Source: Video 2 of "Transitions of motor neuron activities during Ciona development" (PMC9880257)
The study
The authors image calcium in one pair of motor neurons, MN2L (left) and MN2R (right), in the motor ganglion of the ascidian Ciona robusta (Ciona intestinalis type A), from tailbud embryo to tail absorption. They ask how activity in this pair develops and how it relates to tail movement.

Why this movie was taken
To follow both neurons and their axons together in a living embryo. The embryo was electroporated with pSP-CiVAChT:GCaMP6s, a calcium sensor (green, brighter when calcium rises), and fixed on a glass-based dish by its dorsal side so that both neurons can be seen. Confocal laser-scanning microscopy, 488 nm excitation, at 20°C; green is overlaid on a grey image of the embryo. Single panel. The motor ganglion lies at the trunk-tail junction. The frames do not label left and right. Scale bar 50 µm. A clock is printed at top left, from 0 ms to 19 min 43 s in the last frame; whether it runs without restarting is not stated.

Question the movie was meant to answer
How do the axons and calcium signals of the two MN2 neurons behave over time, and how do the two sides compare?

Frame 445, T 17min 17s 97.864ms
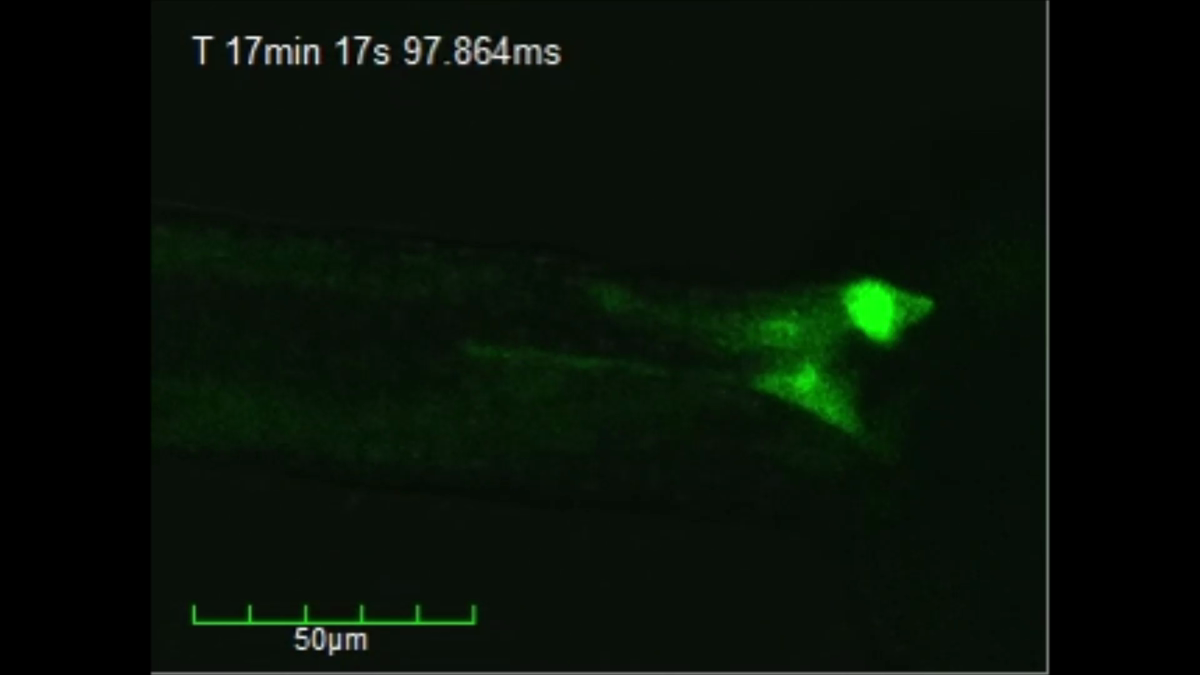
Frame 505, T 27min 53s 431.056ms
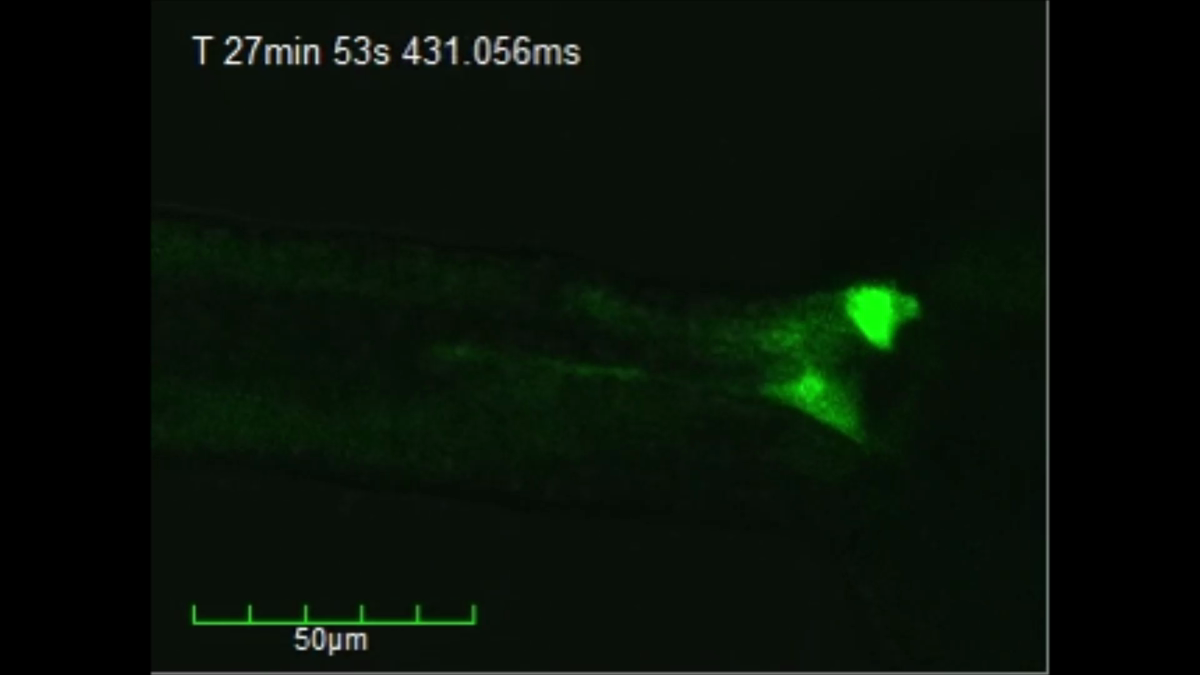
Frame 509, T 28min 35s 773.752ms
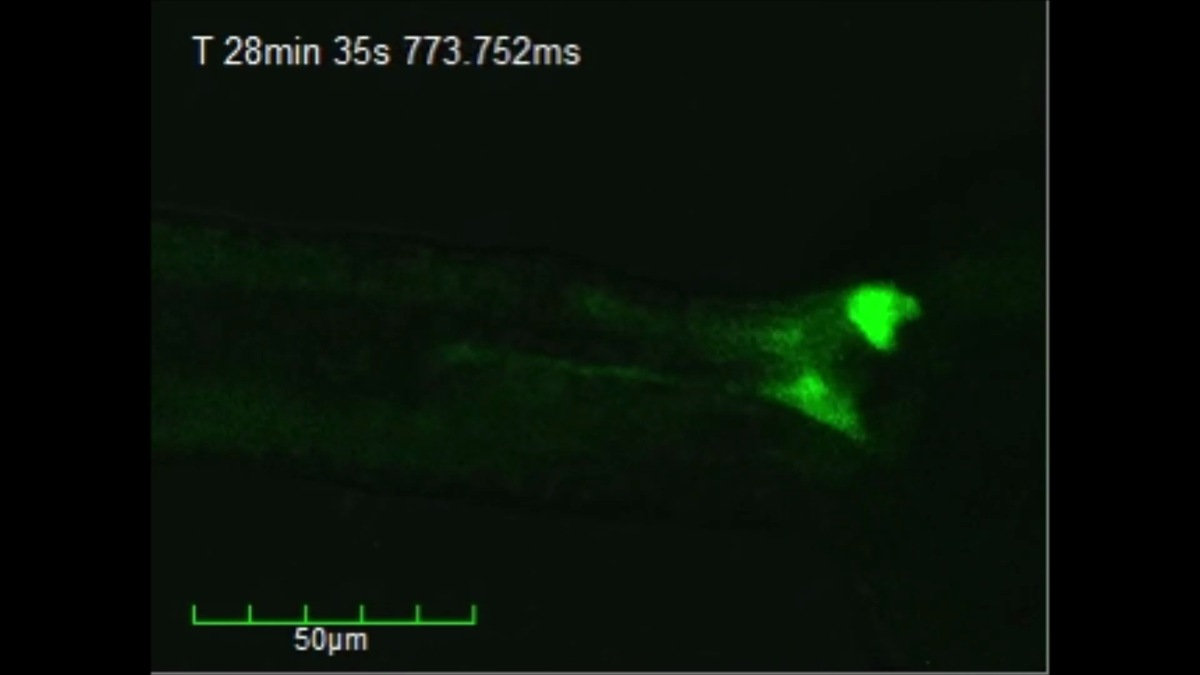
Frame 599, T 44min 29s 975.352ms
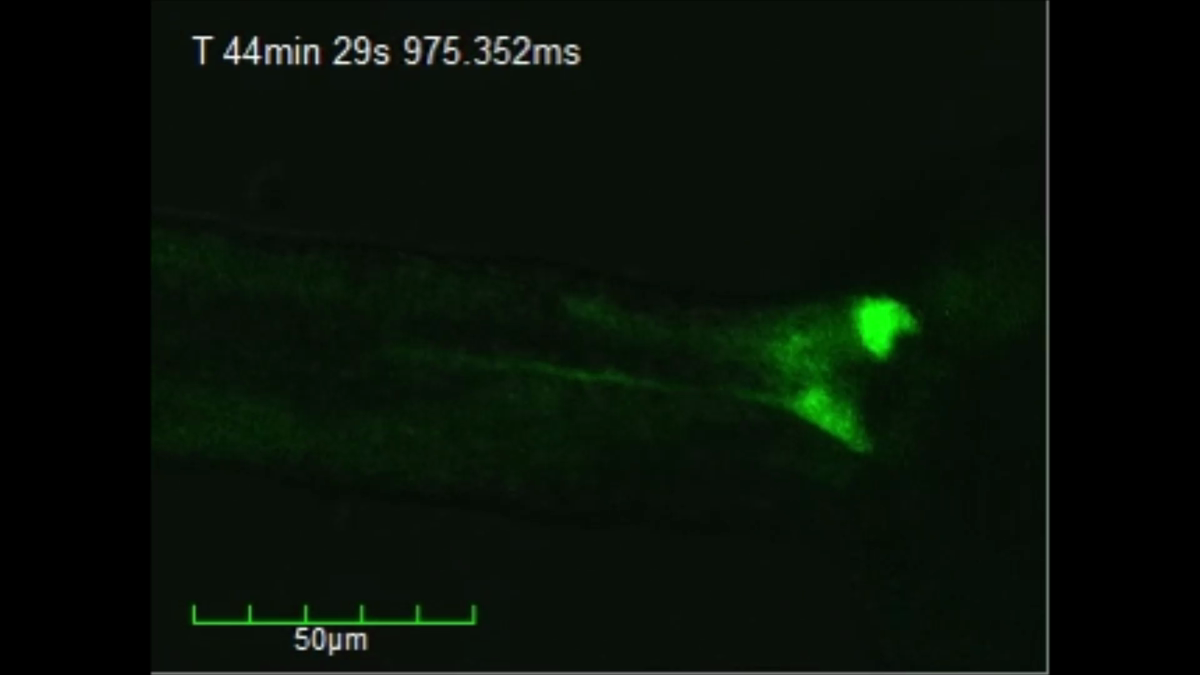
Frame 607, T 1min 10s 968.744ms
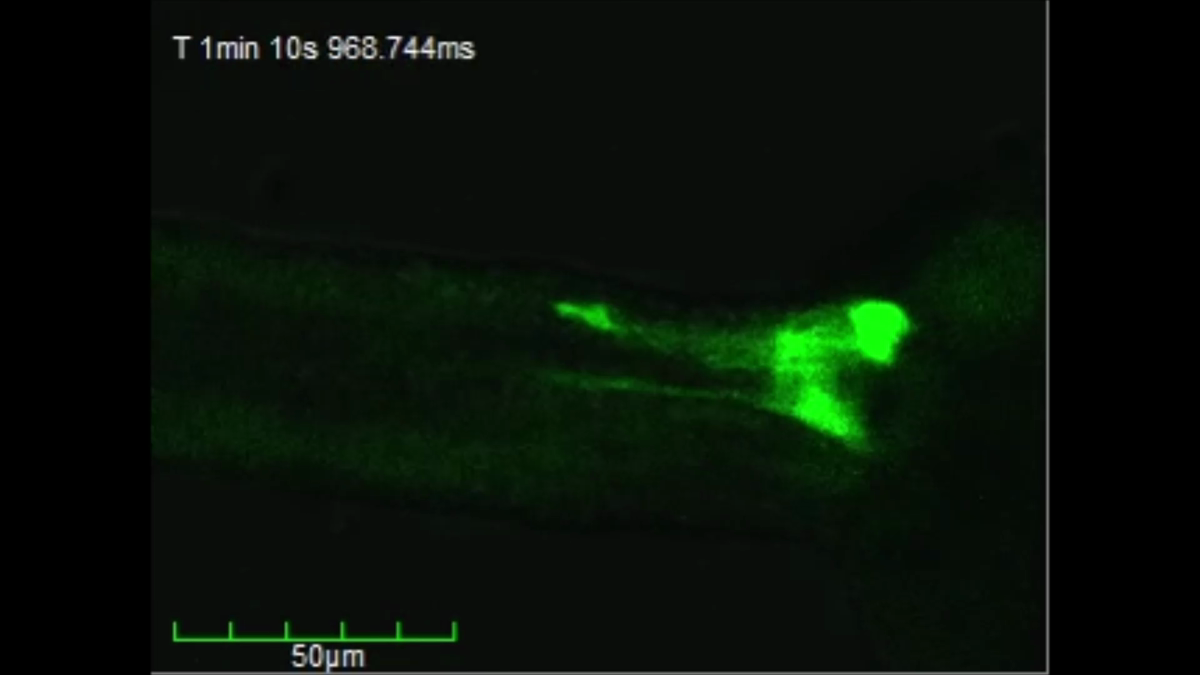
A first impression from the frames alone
Calcium events on the slower side repeatedly start at the distal end of the axon before the cell body. The notes report these events one by one, but together they form a pattern. The process end brightens first at about 15 min of segment 3 and the spindle follows at 16:56. The distal process leads at 41:40 and the whole cell flares at 43:26. The swelling brightens nearly alone at 7:54 of segment 4. It brightens alone again at 6:17 of segment 5, and the whole axon and patch flare by about 7:00. The lead appears to shorten from about 1.8 min to about 40 s. The opposite neuron's flares instead fill cell body and axon within one sample. This could be local calcium entry or store release in the growth cone or young terminal, feedback from muscle contact, or a distal trigger zone that later recruits the cell body. With 21 s sampling, each pair could also be two unrelated events.

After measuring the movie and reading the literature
Axon-tip calcium flashes, but no shown tip-first order
In one sea-squirt embryo the far end of a growing motor-neuron process sometimes brightened without the rest of the neuron, but none of the four proposed tip-then-cell-body pairs is a clean one, and the pictures are too far apart to say where a calcium flash begins.

The claim is that calcium events in the upper, slower-growing neuron start at the far end of its process and later recruit the cell body. The test it needs, imaging of onset at sub-second speed, cannot be run: the frames I have are 21 s apart. The two tests that can be run, lag and waiting time, gave no support. None of the four nominated pairs (0 of 4) is a clean tip-only rise followed by a whole-neuron flare.

Tip-only brightening does exist. At 433 and 435 the end bulb rises 49% and 31% (12 and 8 noise SDs) while shaft, patch, opposite soma and tail background stay flat. It survives three boxes and six classification settings. Frame 645 is also tip-only, but the patch is partly clipped there.

The sequence fails pair by pair. The partner of 433, at 443, is proximal only (patch +40%, tip +3%), with baseline between. At 583 and 693 the shaft rises strongly in the first frame. Frame 645 has no partner. Tip and patch correlate best at zero lag (0.55, 0.57), and no tip lead exceeds a shifted null. Waits to the next patch event match chance, though with only three onsets. The paper's inter-burst intervals, about 40 s to a few minutes, cover the 42-106 s gaps.

Some results point the other way. Patch-without-tip frames occur only in segment 3; segment 5 has three tip-only frames and none patch-only. Frame 455 shows a weak tip rise one sample before the proximal event at 457. At 695 the tip stays up between the two flares of 693 and 697. A distal bias in the older axon is possible, but tail bending in segment 5 makes small changes there insecure.

Cause is untested. A local growth-cone event and two overlapping labelled cells both fit 433/435. The second is weakened, not removed, by the round body's flat rim, since 40% of its box is clipped. Lower-neuron spill is small at six flares; frame 507 is excluded.

The paper uses this movie for outgrowth and plots one trace per neuron. In its seven figures, the text read and the supplement text I found no compartment timing. Growth-cone-confined calcium waves are established in vertebrate neurons (also motoneurons), and distal spike initiation in a lobster motor axon. What remains is one secure tip-only rise in one process of one embryo. The other two movies cannot test it.

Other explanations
Order question:
1. A distal trigger later recruits the soma (about 12%). For: 455 before 457, 693/695 before 697, and no patch-only frames in segment 5. Against: 0 of 4 clean pairs; tip and patch at baseline between pairs 1 and 2; patch-only rises in segment 3; no lag beyond chance.
2. Undecidable onset within one burst, with hidden frames masking any order (about 23%).

Cause of the tip-only rise at 433/435 (separate split):
a. Local event in the growing end of the same cell (about 45%). For: confined to the distal bulb, lasts two samples. Untested mechanism.
b. Two labelled cells: the bulb belongs to the round body and the patch is another cell (about 30%). For: the upper cluster shows a round body and a separate patch, and 40% of the round body's box is clipped. Against: its unclipped rim is flat at 433/435 (-0.014, 0.000) but rises at 377 and 593 (+0.23, +0.29; the latter may be spill).
c. Slow decay of a whole-cell burst at the tip (about 12%). Against: in the one decay caught, 377 to 379, the patch outlasts the tip (+0.59 against +0.02).
d. Focus or movement (about 8%). Against: about 1 px displacement; haze, opposite soma and a box beside the process flat. Much less secure in segment 5, where the tail bends at 685 and 705.
e. Muscle signal or other (about 5%). Against: neighbouring box and haze do not rise.

Spill from the lower neuron is not the general cause of patch events: at six lower flares (351, 469, 473, 495, 549, 565) the upper patch changes by at most 0.07. Frame 507 is the exception and is not counted.

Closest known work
PMC4061854 (opened at passages) is the nearest for the tip-only rise: spontaneous slow calcium waves confined to axonal growth cones of cultured rat hippocampal neurons. It cites such waves in Xenopus spinal neurons in vitro and in vivo (Gomez and Spitzer 1999, known here only through that citation). Same kind of event; different animal, and their seconds-scale kinetic criteria cannot be applied here.

PMC9880257 (source, opened): same movie; whole-neuron bursts, synchrony, asymmetric outgrowth; no compartments.

PMC5670157 (opened at passages): local calcium transients in growth cones of cultured mouse motoneurons. Same cell class, but culture.

PMC6819512 (opened at passages): distal axonal spikes invading the centre in a lobster motor neuron. Nearest to the trigger idea, shown electrically in mature axons; not shown here.

PMC7596717 (listing only, not opened): Ciona gnrh2 neurons. Akahoshi et al. 2021 was not returned by the search and was not read.

Left as possibly new: a tip-only rise in one ascidian motor-neuron process, one embryo.

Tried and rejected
- Tip-to-patch lag correlation with circular-shift null: no lead.
- Wait-time randomisation: P=0.47, underpowered with 3 onsets.
- Uniform event classification with three baselines and two thresholds: 433/435 stay tip-only in all six versions; 545, 569, 683 and 669 change class. It contradicts a simple claim that proximal-only is as common throughout: that holds only in segment 3.
- Hidden flare of the round body, by its rim: none at 433/435 or 645.
- Spill from the lower neuron: at most 0.07 at six flares; 507 excluded.
- Lower axon as positive control: whole-axon rises caught in one sample in segment 3. In segment 5 the lower axon also has distal-weighted frames (685, 731), so the stated contrast between sides is not absolute; 685 coincides with tail bending.
- The control box above the embryo is near black, so its large z values (also at 437, 455, 457) are not meaningful.
- Frames 603-607 ignored: the display gain changes.
- Video1 and Video3: unsuitable.

